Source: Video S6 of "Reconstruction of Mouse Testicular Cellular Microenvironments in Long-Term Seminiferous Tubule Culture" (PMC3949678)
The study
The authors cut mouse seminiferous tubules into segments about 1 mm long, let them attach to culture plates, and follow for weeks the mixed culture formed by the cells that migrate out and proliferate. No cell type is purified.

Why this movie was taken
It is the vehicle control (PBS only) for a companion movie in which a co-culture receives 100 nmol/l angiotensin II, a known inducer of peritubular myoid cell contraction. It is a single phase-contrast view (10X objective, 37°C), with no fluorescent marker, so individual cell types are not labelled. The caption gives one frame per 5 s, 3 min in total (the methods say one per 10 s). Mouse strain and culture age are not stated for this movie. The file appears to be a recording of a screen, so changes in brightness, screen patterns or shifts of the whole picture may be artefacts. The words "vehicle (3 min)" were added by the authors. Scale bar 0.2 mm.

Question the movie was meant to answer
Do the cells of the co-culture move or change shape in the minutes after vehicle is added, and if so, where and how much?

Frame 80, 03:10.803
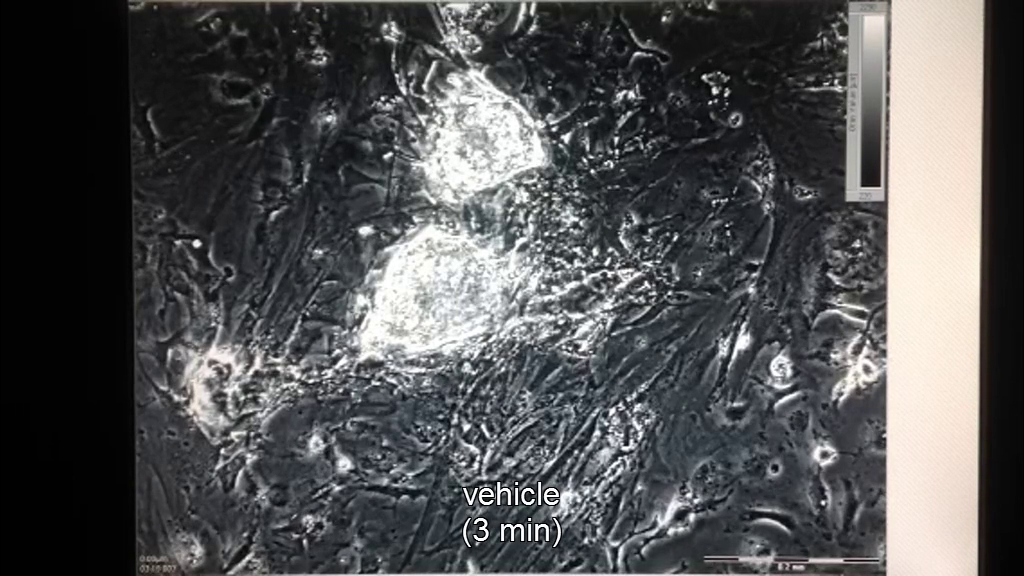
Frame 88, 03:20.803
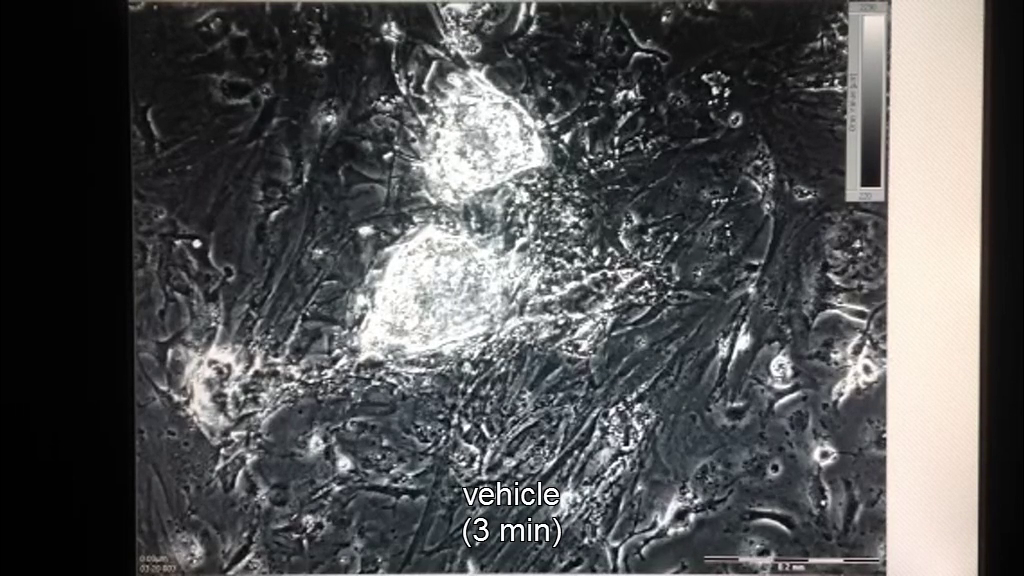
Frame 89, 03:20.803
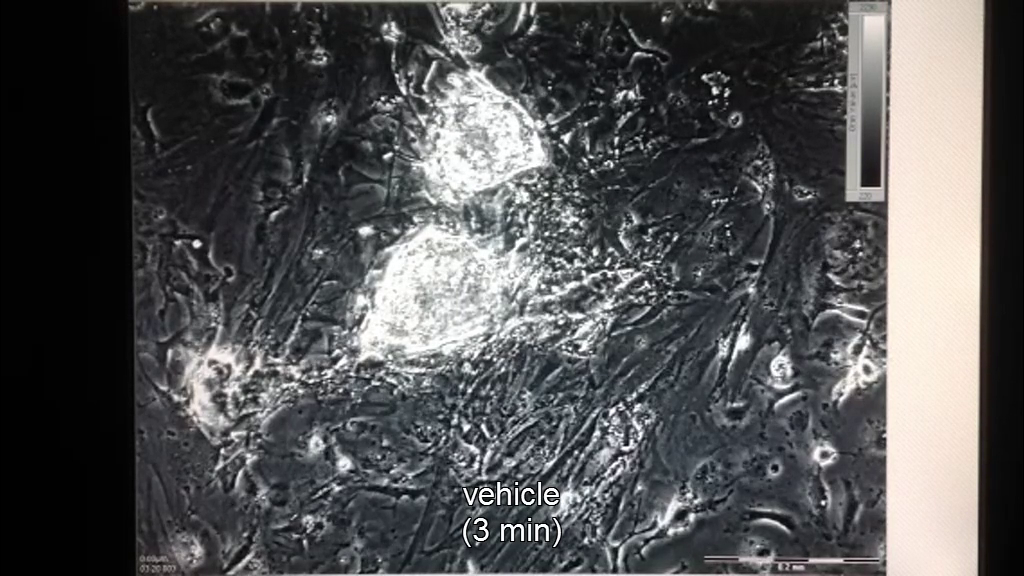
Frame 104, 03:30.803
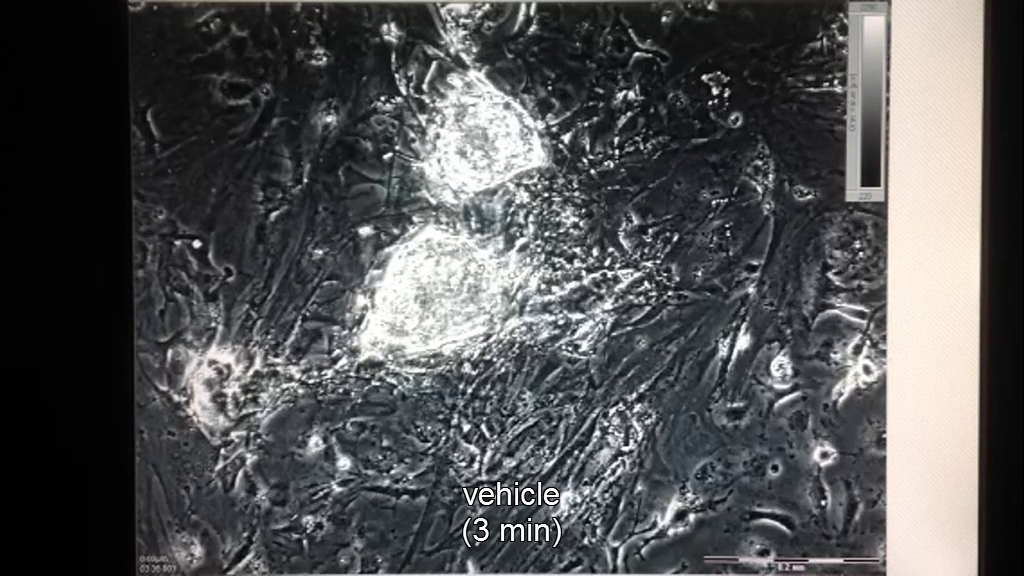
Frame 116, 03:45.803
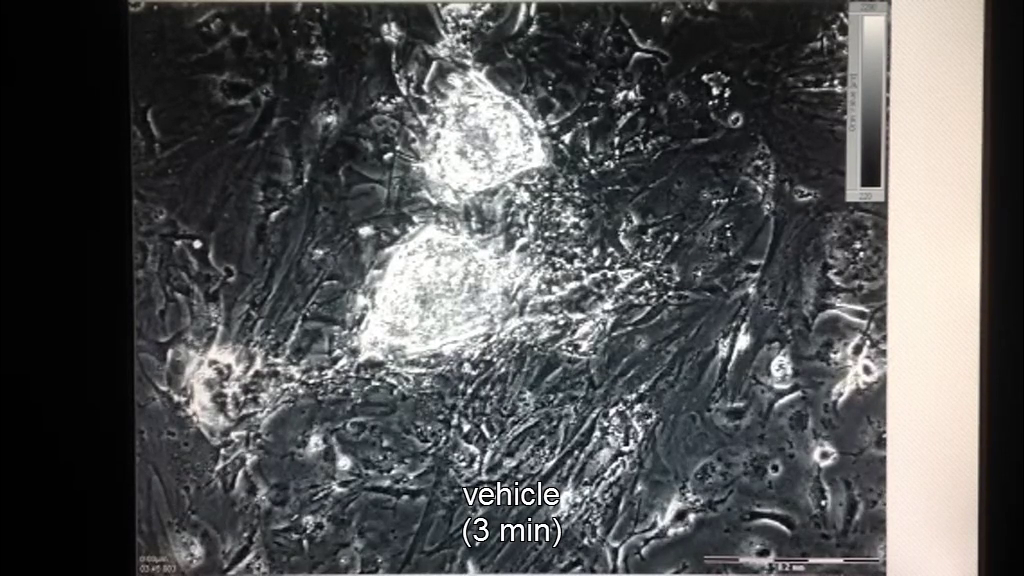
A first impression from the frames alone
One strand is drawn a few micrometres toward its far end and stays there, in vehicle alone, while its neighbours are still. Seen and recorded in the notes: the strand's near end shifts about 4 µm from about 03:15, and the shift fades to nothing about 100 µm along. The beaded process at the near end opens into a fan of folds around one bright point, with no relaxation by 04:50. Established: myoid cells can contract without added hormone, and resting tension recoils when an adhesion fails. Inference: the graded displacement suggests shortening within the strand rather than crawling of the whole strand. The slow, held course is unlike a phasic twitch. It could be a tonic contraction of one cell or slow peeling of an adhesion under resting tension. It matters because a vehicle control is usually read as motionless, and this sets the local background for the angiotensin II movie.

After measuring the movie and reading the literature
One cell patch pulls inward without hormone
In a mouse testis cell culture given only salt solution, one strand and the cell body beside it were seen once to be drawn about 4–6 micrometres towards a fixed far end over roughly two minutes, while a neighbouring patch moved the other way, so this hormone-free control is quiet but not motionless; the cause is untested.

The culture is a mixed, tensed sheet of testis cells given PBS only. What cannot be tested comes first: there is no calcium, force, actin marker or pre-addition frame, so the cause of any motion is inferred. This is one event in one movie.

The motion is real. In a slim strand below two bright rounded cells, the near end moves about 6 µm, the middle 4–4.6 µm, and the far end, about 115 µm away, not at all. Odd and even frames agree, and overlay text and fixed cells on both sides are still. Drift and screen artefacts do not explain it.

The first description needs changes. Movement starts by frames 25–55, not 80, and is half complete near frames 82–107. It is not a smooth fade: much of the strand moves as a block while one short stretch loses 13% of its length. A round granular body moves with the strand, so the unit is probably a whole flat cell or two joined cells. The neighbours are not all still: an upper-left patch moves about 4 px the other way. Seven coherent patches move in the field, this one by far the largest.

The best reading, at about even odds, is slow local shortening that pulls in the rest. The distance from still ground on the left to the moving bright point grows 6%. The course is S-shaped at 7 of 8 strand points; one point at the fan favours an exponential. Injected test courses were told apart in 18 of 18 trials, so the tracker does not make the S shape, and sudden recoil is unlikely. But the strand and its upper-left neighbour separate by 14%, which a junction giving way slowly would also produce, and slow peeling can be S-shaped. The courses on the upper-left side are mixed. The lack of a visible gap is a weak test. Calling the cell myoid is only plausible.

In the angiotensin II movie the same grid finds 541 of 2228 points moving more than 2 px, with inward pulls at the cluster, against 110 of 2329 here. One movie each, with different fields, proves no drug effect, but the authors' contrast stands over a sparse background.

The paper does not describe this event. It does report hormone-free tearing over hours, infers contractile cells and shows αSMA-positive cells at tightening fronts. Spontaneous peritubular contraction in tubules and slow micrometre-range myofibroblast contraction are known. What is left is one measured minute-scale example of expected behaviour. Vehicle movies with pre-addition frames, calcium imaging and blebbistatin would decide the cause.

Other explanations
(a) Gradual yielding of a junction or adhesion between the strand and its upper-left neighbour, both sides then retracting under resting tension; about 35%. For: the two sides separate by 14%; fan point (325,488) and one upper-left point have exponential courses; the paper reports tearing over hours. Against: ground-to-bright-point distance on the left grows rather than being released, and no visible gap (brightness between the sides 69–72 throughout), but that gap test was never validated on a known tear, so it counts for little. Slow peeling can itself be S-shaped, so the course does not exclude it.
(b) Abrupt recoil after one failure; about 3%: rejected at 7 of 8 points with a working positive control, not at (325,488).
(c) Crawling, or rear retraction of a migrating cell; about 10%: the far end is still for 160 s, but no longer record exists.
(d) Drift, focus, screen or codec artefact; about 2%: text, fixed neighbours and whole-frame shift are still; keyframe jumps every 25 frames exist but odd and even frames agree.
(e) A disturbance from adding PBS could trigger any of (a)–(c); not testable.

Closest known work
NEAREST, opened: PMC3949678 itself. Same: hormone-free tearing and tightening of these cultures, with contractility inferred. Left as new: one strand in vehicle, followed over about 2.5 minutes with numbers.
PMC7840184 (opened, passages): spontaneous low-amplitude movements of mouse tubule slices and spontaneous contractions in vivo with peritubular calcium signals; differs as intact tubules, not flat culture.
PMC3653915 (opened, passages): states that myofibroblasts combine µm-range Rho-dependent contraction with periodic contractions of about 400 nm; the first resembles a slow held pull; differs in tissue and readout.
PMC5344232 (opened, passages): HGF-induced myoid contraction in rat tubules; differs, agonist and fixed samples.
PMC10881163 (search abstract only): fibroblasts retract a narrow trailing edge irregularly and abruptly; bears on rival (c).

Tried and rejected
First crop was on the wrong strand. Matching against the first frame jumped to the search edge at x 360 and was unstable at x 350, so chained tracking was used. Corrected from the first version: the sigmoid count was misstated as 8 of 9 (it is 7 of 8); the first S5/S6 grid and patch count stopped at y 470–475 and missed the strand itself, so S6 rises from 3.1% to 4.7% and the patch count was redone (a finer run, a check, returned nothing). Gap-brightness test is unvalidated. Abrupt recoil and drift were tested and rejected.

